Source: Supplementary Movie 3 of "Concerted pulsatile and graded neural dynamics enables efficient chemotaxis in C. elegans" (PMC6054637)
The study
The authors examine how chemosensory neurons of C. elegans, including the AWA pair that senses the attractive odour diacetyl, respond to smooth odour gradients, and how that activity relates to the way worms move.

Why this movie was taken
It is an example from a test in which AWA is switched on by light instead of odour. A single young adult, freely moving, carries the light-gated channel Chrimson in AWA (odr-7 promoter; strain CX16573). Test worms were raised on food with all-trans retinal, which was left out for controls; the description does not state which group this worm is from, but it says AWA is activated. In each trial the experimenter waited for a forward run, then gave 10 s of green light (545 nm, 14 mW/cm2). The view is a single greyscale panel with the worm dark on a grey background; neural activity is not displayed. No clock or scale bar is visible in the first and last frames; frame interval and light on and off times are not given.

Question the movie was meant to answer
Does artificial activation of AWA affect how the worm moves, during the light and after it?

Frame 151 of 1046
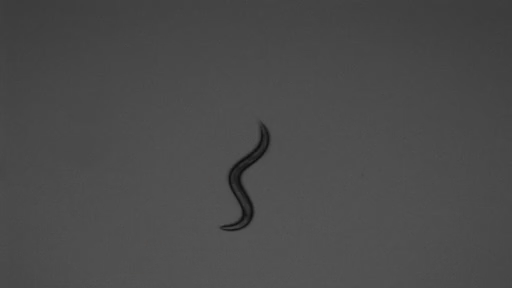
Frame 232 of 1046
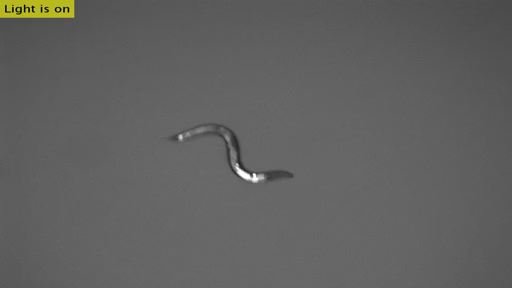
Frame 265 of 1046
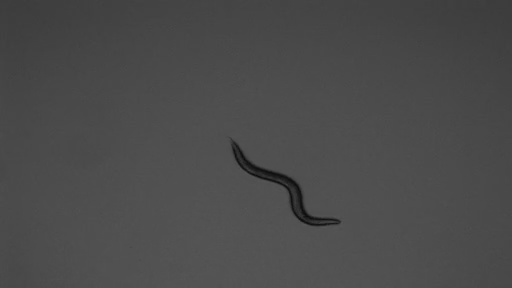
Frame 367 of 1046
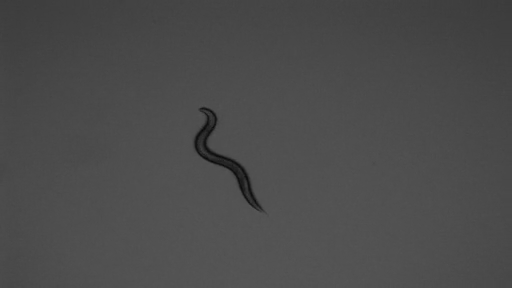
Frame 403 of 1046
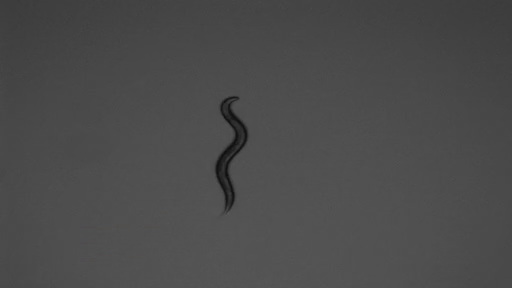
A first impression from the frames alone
A deep turn recurs at a fairly narrow delay after light-off, even when the prompt reversal is absent or weak. Seen, using the light-off frames in the notes: a deep turn comes about 66-72 frames after pulse two, 48-52 after pulse three, 58-60 after pulse four (a second turn), 60-80 after pulse five, 52-58 after pulse six, 56-62 after pulse seven and 52-60 after pulse eight. Each note judged its late turn compatible with spontaneous turning, but the set is more regular than the single cases suggest. Pulses five and six had little or no prompt backing, yet the late turn still came. Inference: loss of AWA drive may start a slow change of state, a delayed second component separate from the prompt reversal. Major confound: the next light waits for a forward run, so turns must fall inside limited dark windows. Pulses three and four also had additional turns, so picking one event per pulse adds bias.

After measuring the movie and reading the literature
Late turns after light-off; fixed delay unproven
In one worm, all eight complete dark periods after a light pulse that drives its AWA smell neurons contain a deep or large turn, but only five of the eight turn within the same four seconds, which chance placement in these short, experimenter-ended periods also gives about one time in eight or more.

The tests that would decide this cannot be run here: there are no sham pulses, no no-retinal worm, no long fixed dark intervals and no neural imaging. What follows concerns one worm and eight complete dark windows.

Seen. Nine deep coils occur in the seven windows after pulses two to eight, at 72; 50 and 78; 22 and 58; 80; 54; 60; and 58 frames after light-off (seen). The first reader's frames are close. A large bend 30 frames after pulse one was left out. No deep turn occurs in any of nine light pulses. Pulse six has no prompt backing and pulse five only a brief stall, yet both windows contain a late coil.

Frames are not a steady clock. Pulse length grows from 20 to 32 frames while the crawling wave keeps 4.5-6 cycles per pulse. Taking each pulse as 10 s, the turns fall between about 7 and 27 s, and 5 of 8 windows have one within the same 4 s.

Is this regular? Picking a favourable turn per pulse gives p=0.029 against uniform placement, but 0.067-0.20 with a short dead time; first turns give 0.24; the 4 s cluster gives 0.13. In four of eight windows light returned 10-12 frames after the turn, so behaviour set the window's end. Memoryless turns under such gating, with assumed parameters, cluster as much in 59-100% of simulated sets.

Evidence the other way: 5 of 10 turns fall in 15-20 s (p=0.015, bin chosen afterwards), and only 1 of 10 before 10 s (p=0.066). Gating was not strict. The test would nearly always detect a tight delay acting in every window, but often miss one acting in 60-75% of them. So a strict clock is unlikely and a loose one stays open.

Nor is the turn clearly separate from backing. A backward wave precedes 6 of 10 turns clearly and 3 weakly; pulse two is unresolved. Most late coils therefore look like the usual reversal followed by a turn.

The paper already says this worm backs and then reorients, and Fig. 2 places reversals in the falling phase of AWA pulses. Supp. Fig. 4 scores only the light period. Larsch et al., cited for raised turning afterwards, could not be opened. Turning states lasting many seconds are described elsewhere.

Verdict: late turns confirmed; narrow delay not established; its cause untested.

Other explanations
1. Short dead time after light-off, then raised turning with no fixed delay (about 20%). For: 1 of 10 turns before 10 s; Fig. 2c-e has reversals in the falling phase of AWA pulses. Against: p=0.066 only; one turn at 7 s.
2. A delayed component with its own clock (about 10%). For: 5 of 8 windows at 16-19 s, p=0.015 post hoc; P5 and P6 turn without clear prompt backing. Against: P1 about 14 s, P2 27 s, P5 26 s; scan p=0.13. Power check: a 17.5 s delay in every window with 1-2 s spread would show 5 or fewer in 0-8% of sets, so that tight version is unlikely; a delay acting in 60-75% of windows would go undetected in 17-82% of sets, so a loose version is not excluded.
3. Response to light or heat, not AWA: untested here. The paper's no-retinal group was scored only during light.

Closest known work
Nearest opened: PMC6054637 (source). Same worm; backing then reorientation after light-off is stated. Left as new: only the measured delays, from one worm, whose regularity is not established.
PMC12324552 (opened by passages): turn intervals with two timescales, and sensory input (AWC-ON activation) moving worms into a turning state lasting many seconds. Same idea of a slow state; different neuron, no fixed delay.
PMC6894930 (opened by passages): AWA-Chrimson excites AIA unreliably; AIA supports forward movement in odour and reversals on removal. Circuit background in paralysed worms.
Larsch et al. 2015, known here only through citations: the id recalled, PMC5045890, was not available and a title search missed it. Its time course may already show late turns.

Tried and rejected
Continuity-only head tracking swapped ends in coils; redone with end width and the bright anterior gut. Lag-based wave direction aliases in early frames. My earlier statement that every late turn from P2 to P8 closes a reversal was too wide: a direction test supports 6 of 10 clearly, 3 weakly, 1 not; frames 195-225 viewed singly did not settle P2. The p=0.029 result did not survive a dead time or use of first turns. The a check simulation picked turns near 19 s, so the unbiased scan of a check is used. Preceding-pulse clock puts P1 at 15.0 s and 6 of 10 turns in 15-20 s; interpolated clock, 13.8 s and 5 of 10.

